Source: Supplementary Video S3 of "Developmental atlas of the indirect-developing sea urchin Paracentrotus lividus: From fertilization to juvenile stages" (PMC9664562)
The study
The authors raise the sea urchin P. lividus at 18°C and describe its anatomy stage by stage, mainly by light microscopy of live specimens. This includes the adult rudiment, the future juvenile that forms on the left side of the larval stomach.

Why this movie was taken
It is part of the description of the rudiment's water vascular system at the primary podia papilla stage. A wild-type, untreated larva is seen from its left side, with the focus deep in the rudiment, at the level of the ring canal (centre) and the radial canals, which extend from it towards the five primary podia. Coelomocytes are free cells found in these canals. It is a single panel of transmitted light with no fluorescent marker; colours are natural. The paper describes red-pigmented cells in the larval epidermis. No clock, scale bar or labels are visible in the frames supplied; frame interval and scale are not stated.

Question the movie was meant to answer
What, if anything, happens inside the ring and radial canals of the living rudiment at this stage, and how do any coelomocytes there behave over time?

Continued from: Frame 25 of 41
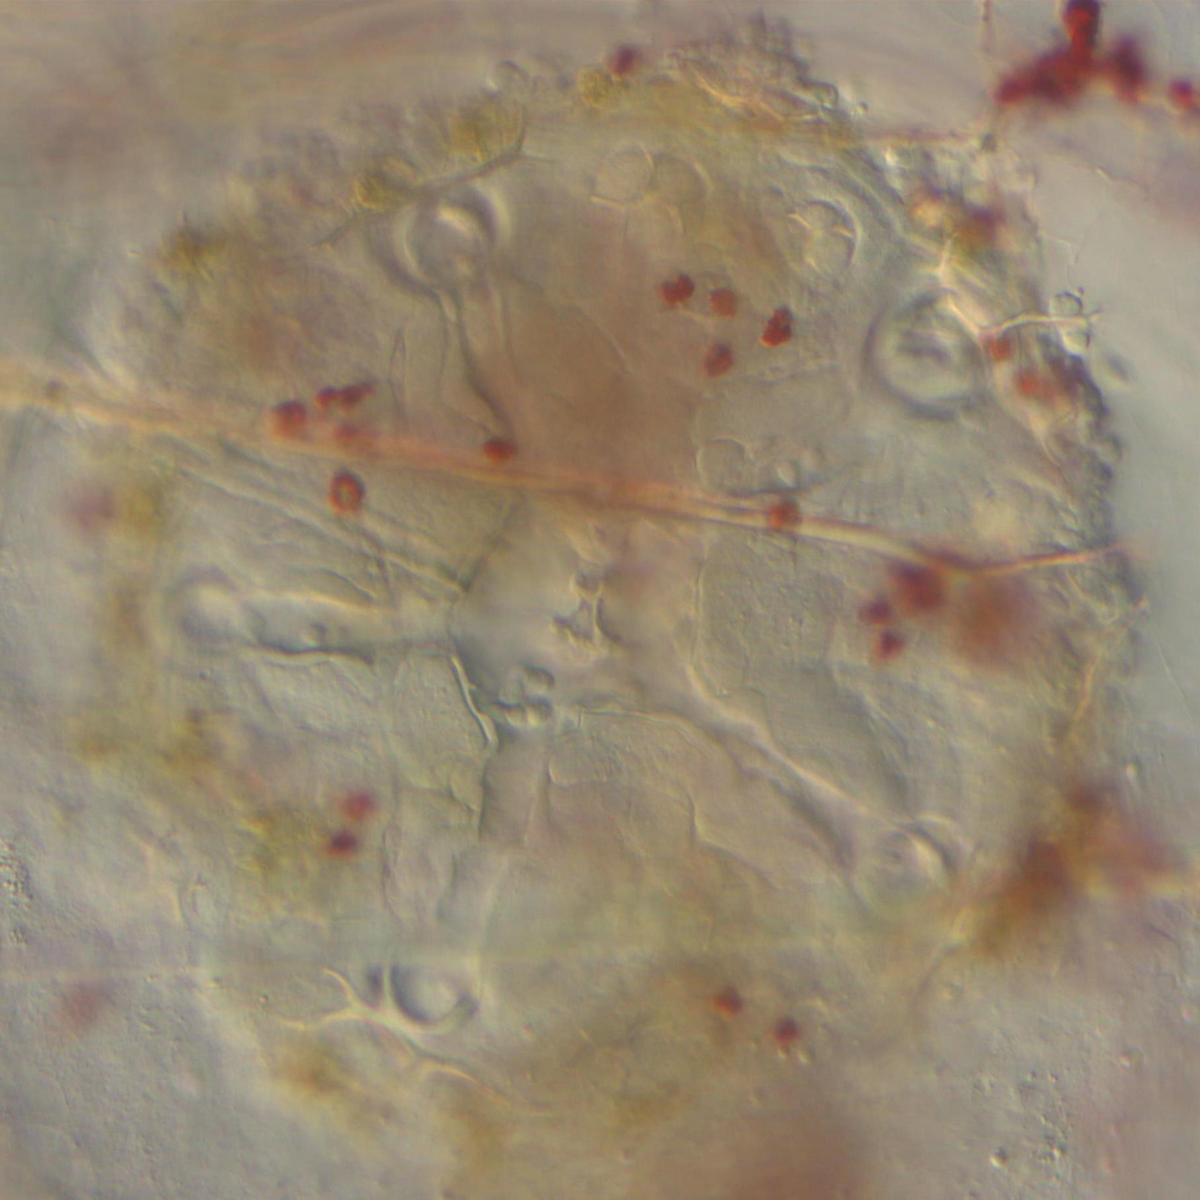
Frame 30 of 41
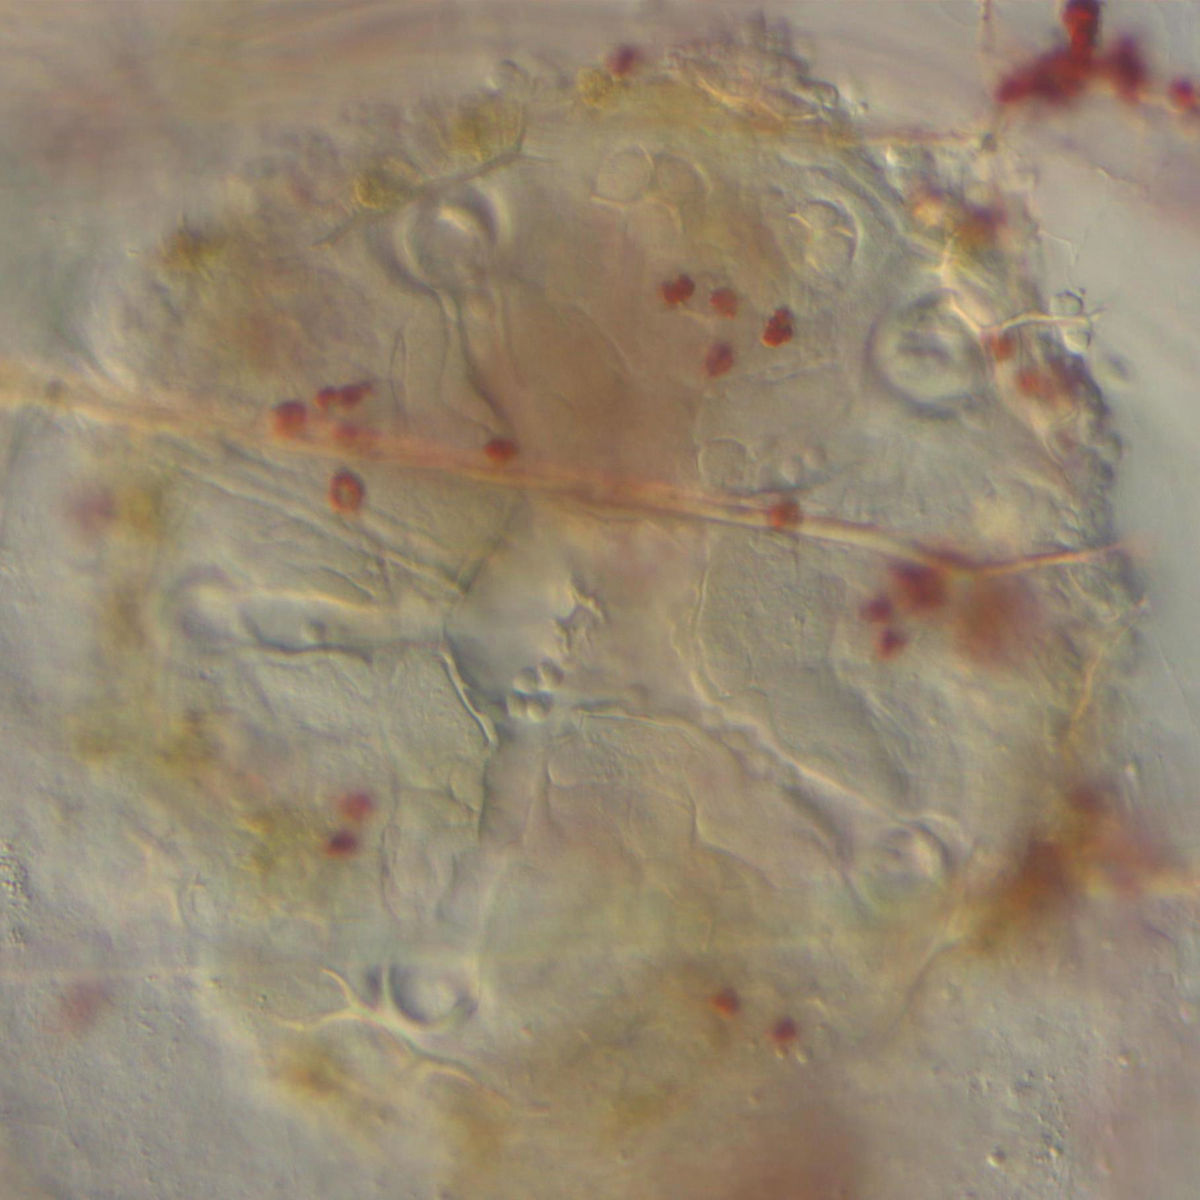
The coelomocytes in the opposite canal reverse again. Their file, which gives the canal's inner border a beaded look, is farthest out around frame 27 and then moves about one cell diameter back toward the ring by frame 30, every bead shifting in parallel. Beads that travel while the canal wall stays in place are bodies inside the lumen, not buckled lining, and a second outward-to-inward turn fits fluid sloshing back and forth. Bodies in the upper podium's canal are also moving ring-ward.

In frame 30 the ring's wall at the mouth of the free cell's canal jerks away from the lumen by about a quarter of a cell diameter. It repeats the earlier jerk in frame 4, in the same place and direction. A muscle twitch nearby or a brief pressure pulse could cause it; the beads do not change course at that moment.

At the lower canal's mouth the rosette keeps opening: two rounded bodies stay at the mouth and two reach into the lumen toward the upper cell, as a clump of adherent cells loosening would. The upper cell loses its strand and distinct knob and becomes a compact star with short points, probably by retracting and re-forming actin-supported projections. The free cell stays put.

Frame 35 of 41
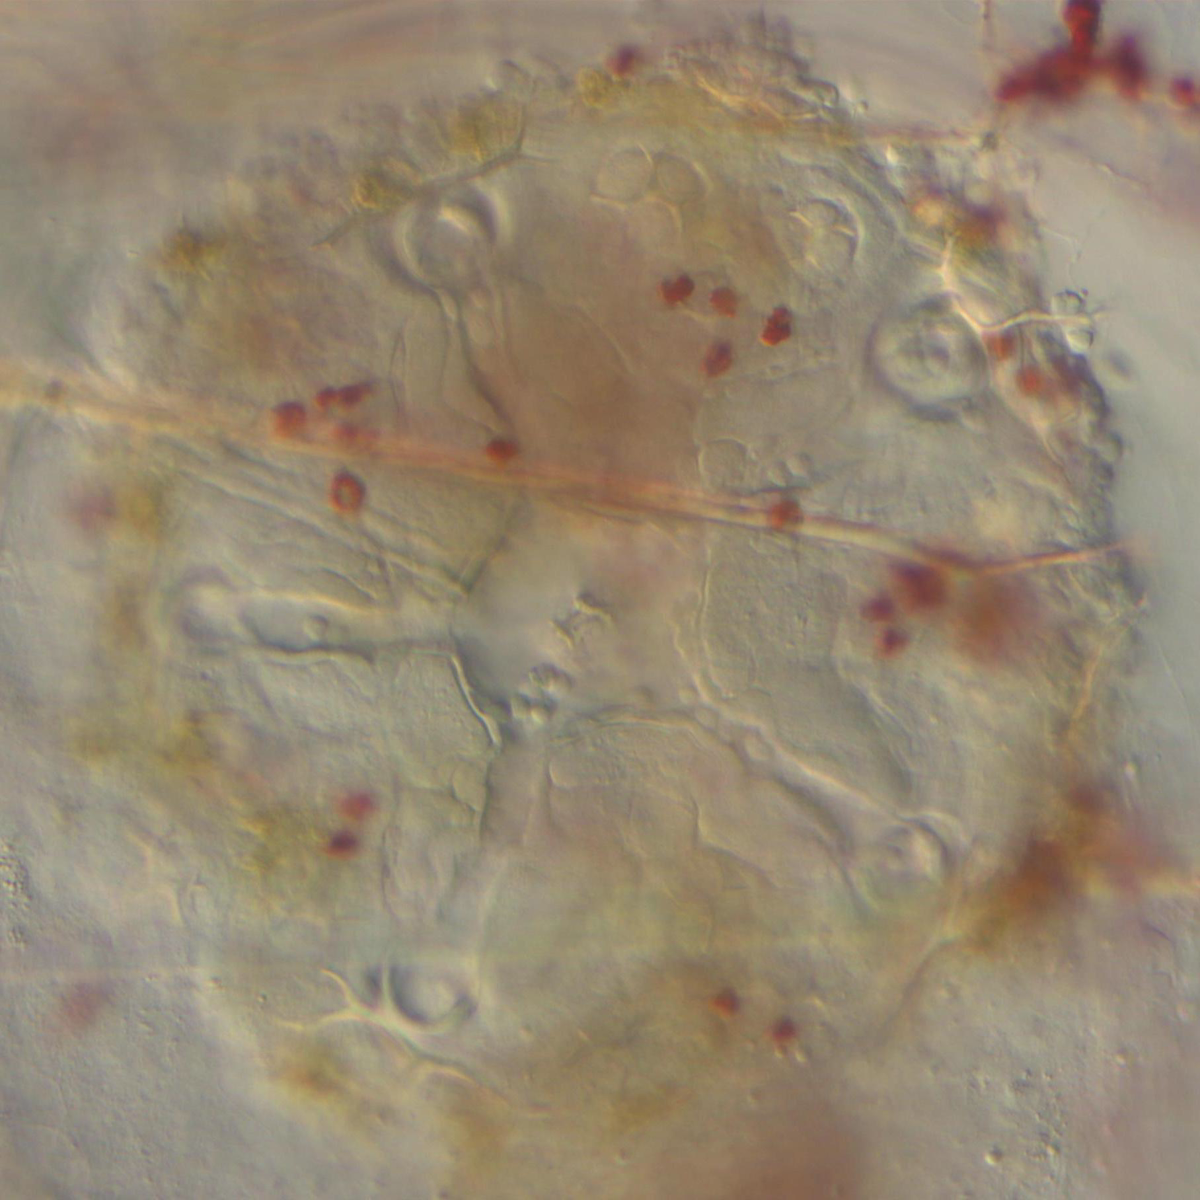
Fluid keeps drawing coelomocytes toward the ring. The beads in the opposite canal travel another one and a half to two cell diameters ring-ward, evenly spaced, and the first of them reaches the canal's mouth by frame 35. Bodies in the upper podium's canal drift ring-ward over much of the interval too. The podium at the beaded canal's end shifts toward the ring, together with the end of its canal, by a fraction of a cell diameter. Drawing in of that podium could be pushing fluid out, but the shift is small and part of it is shared by nearby tissue.

The ring's own cells change shape without leaving their sites. The clump at the lower canal's mouth, at first a compact four-lobed group, lengthens into the lumen and ends as a lower pair at the mouth and an upper pair nearer the other cell. Adherent cells sliding past one another would do this, although a single lobed cell stretching is still possible. The upper cell loses most of its sharp points and ends as a smoother, bent body, another retraction phase that fits repeated extension and withdrawal rather than steady migration.

The wall at the free cell's canal recoils from its jerk by frame 31 to 32, and the free cell stays almost in place.

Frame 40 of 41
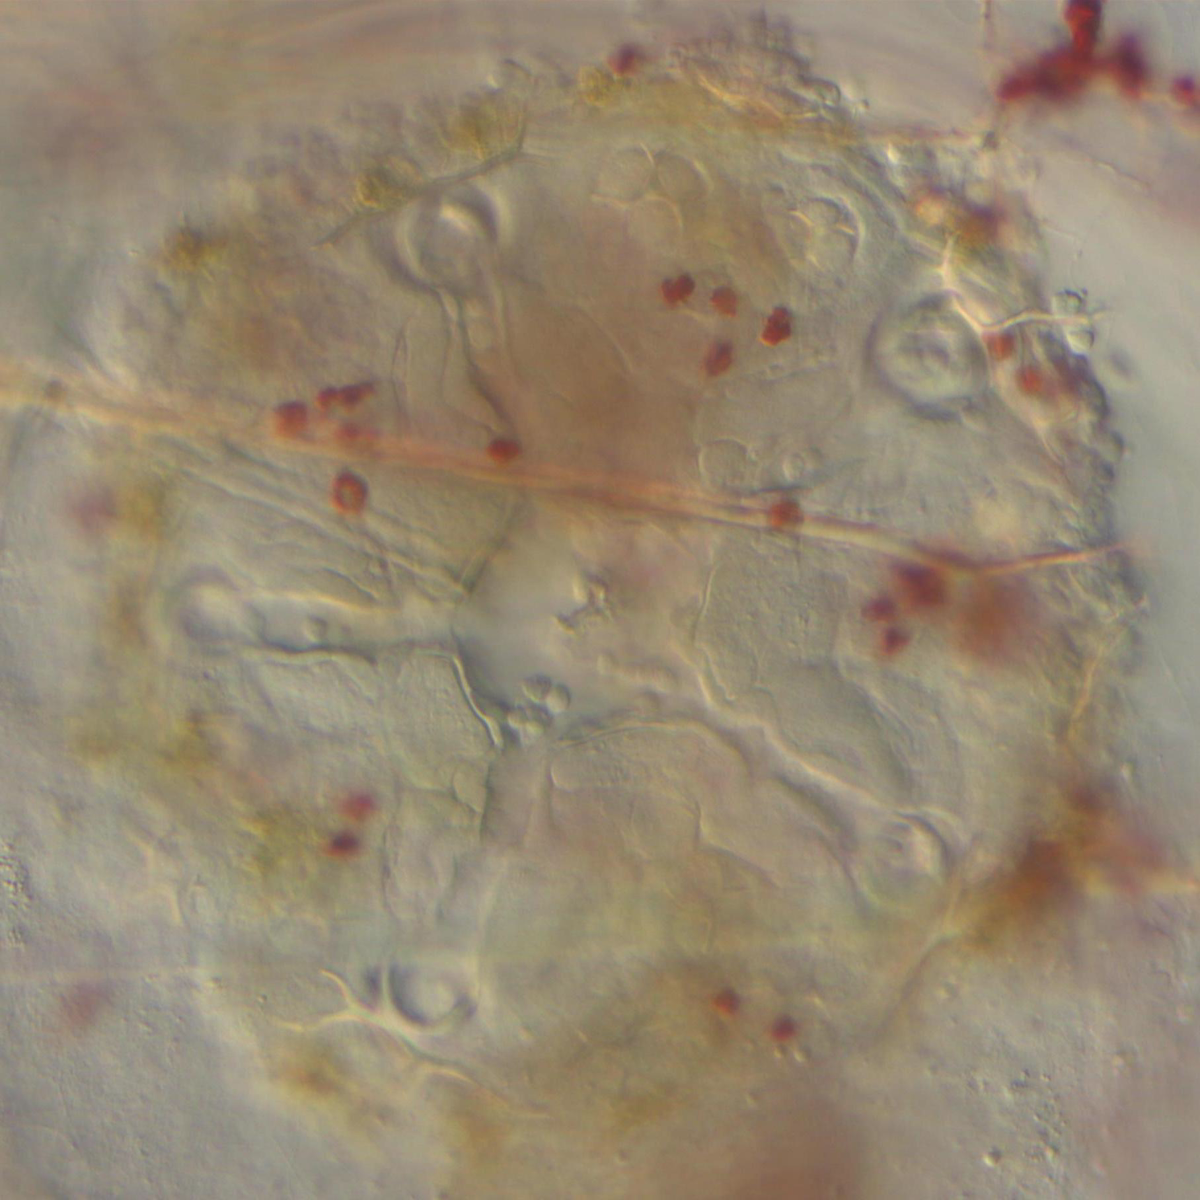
Coelomocytes are carried out of the beaded canal into the ring canal. The last beads speed up after frame 35, covering about three cell diameters in three frames, and gather at the mouth. They join into a lumpy strand by frame 38 and swing into the ring lumen, while the canal they leave becomes smooth-sided. The whole file empties in the direction it has been moving since frame 27, so this looks like the completion of one inward stroke, longer than the earlier one that stopped at the mouth. Flow explains this better than crawling; sticking between the cells probably keeps them in a strand.

The podium at that canal's end continues to shift slightly toward the ring. This is compatible with fluid being squeezed from it, but too small to show that it is the pump.

The upper cell extends again, ending as a narrow body with a forked foot and a knob. The clump at the lower canal's mouth draws back into a compact group, so its earlier lengthening was reversible rather than steady dispersal. Neither is swept along as the strand passes nearby, nor is the free cell in its own canal, so these cells are probably adherent or out of the main stream.

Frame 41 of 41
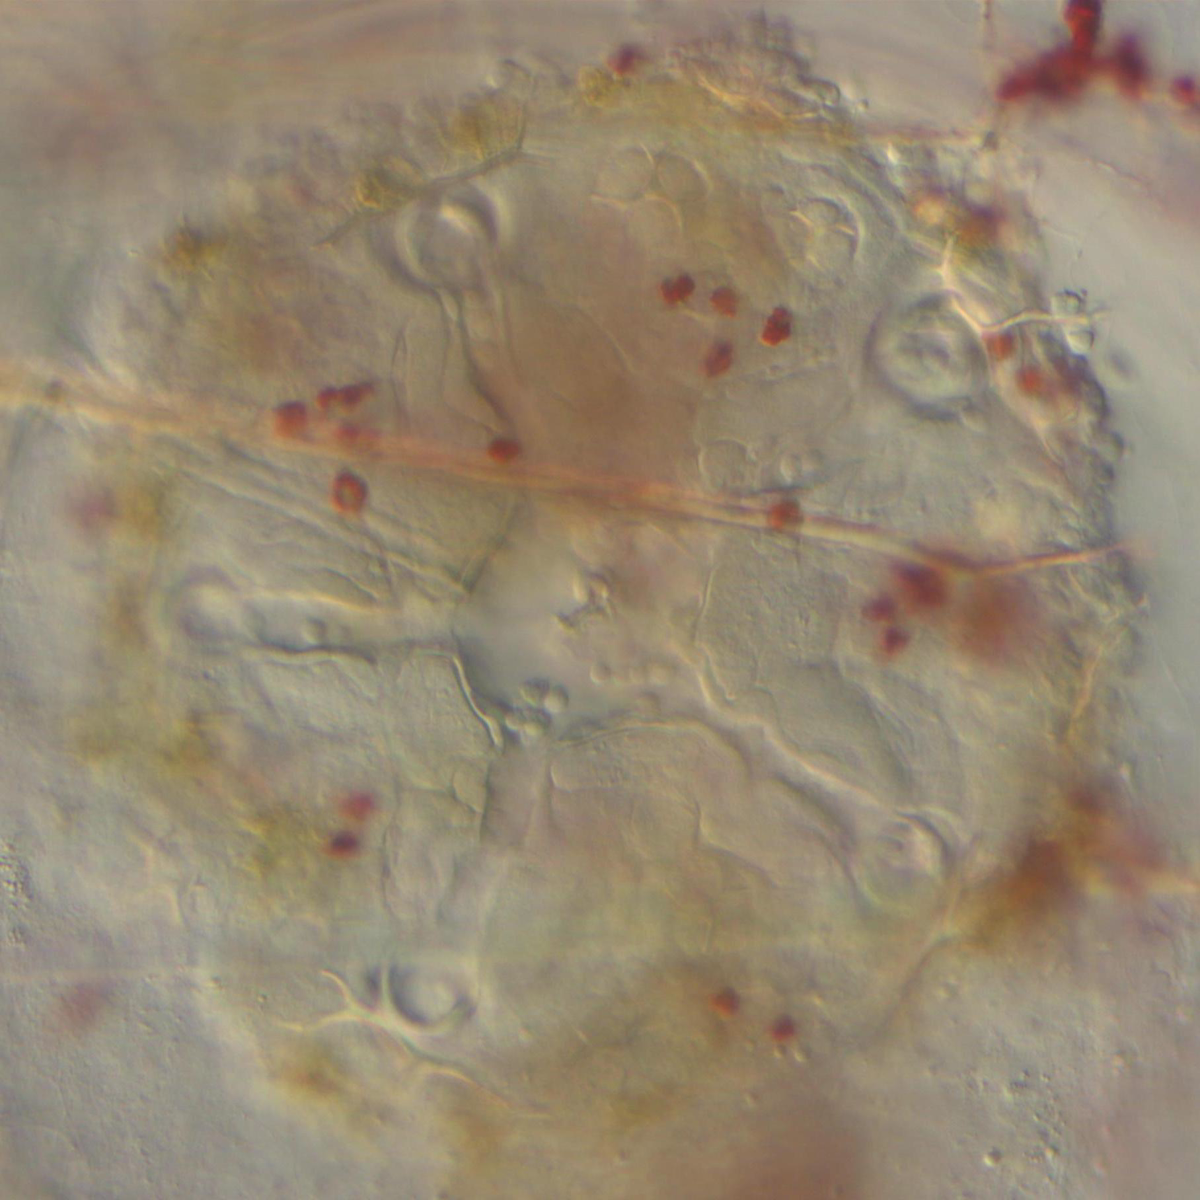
The bodies that entered the ring canal are probably separate coelomocytes. In this last single-frame step, their lumpy strand resolves into a row of about three rounded bodies, with another nearer the canal wall. Separate spheres favour loosely associated cells over an epithelial fold, although one lobed cell, or a slight depth change sharpening the outlines, is still possible. The row tilts slightly but does not clearly advance, so the inward stroke may be ending.

The upper cell keeps its forked foot and knob, the rosette stays compact at its canal mouth, and the free cell does not move. The pair of rounded bodies beside the larval rod is still there, one overlapping the other.

Across the movie, two behaviours run side by side. Some coelomocytes ride back and forth between radial canals and ring in evenly spaced files, which fits fluid that repeatedly reverses. Others stay anchored and extend, retract and regroup, probably through adhesion and actin. What drives the fluid is not visible: the podia shift only slightly in this plane, the lining folds and twitches locally, and a contribution from cilia cannot be excluded.

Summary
The rudiment is building the juvenile's hydraulic system: a ring canal joined to radial canals that line the primary podia. Skeletal spicules lie beside two podia. No clock or interval is given, so times are frame numbers.

Coelomocytes behave in two ways. In the radial canal opposite the free cell's canal, a file of rounded bodies shuttles: podium-ward until about frame 8, ring-ward to the canal's mouth by 16, podium-ward from 19 to 27, then ring-ward until they enter the ring (36 to 41). The strokes span about one to six cell diameters, and the bodies turn together. Bodies in the upper podium's canal also reverse, with different timing. This fits cells carried by fluid that flows back and forth.

Other cells stay anchored in the ring. One changes from a spiky arch (11) to a pointed body (25), a bent body (35) and a fork-footed body (41), probably by actin remodelling. A clump at one canal's mouth forms a rosette (15), loosens (25), lengthens (35) and regroups (41). A round cell in another radial canal barely moves.

The lining also moves: a corner of the ring folds inward and back (about 10 to 26), and its wall twitches at 4 and 30.

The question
The movie answers this well for movement. Probable coelomocytes travel back and forth along radial canals and into the ring, as the authors' title, circulating coelomocytes, implies. Parallel tracks, even spacing and shared reversals favour transport by fluid over crawling. Cells that stay put beside this traffic are probably adherent, or lie in a canal with little flow.

It does not settle cell identity or give speeds, because there is no marker, scale or interval. Nor does it show the pump. The podium at the beaded canal's end shifts toward the ring by only a fraction of a cell diameter from about frame 26, and the earlier, faster inward surge had no such shift.

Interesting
1. The files reverse direction repeatedly, but the canals do not all turn at once. Each podium may exchange fluid with the ring on its own, by contracting and relaxing. In another movie of the same stage, podia visibly bend and change shape. I am confident of the reversals, unsure of the drive. Filming podia and canals together, with contraction blocked or cilia stopped, would separate muscle from ciliary flow.

2. The ring's border beside the beaded canal moves outward by nearly one cell diameter between frames 13 and 18, as the file arrives, and stays there. Incoming fluid may stretch it, or the lining may relax. The twitches at frames 4 and 30, in the same place and direction, hint at muscle or a pressure pulse. I am sure of the shifts, not the causes. Calcium imaging of the lining would test for contraction.

3. Coelomocytes may be of different types or states: riders, a probing cell, a clump and a still, round cell. The clump's similar-sized bodies could also be one spherule-filled cell; I lean modestly toward several. Membrane and nuclear dyes would decide, and blocking calcium-dependent adhesion would test what keeps some cells out of the flow.

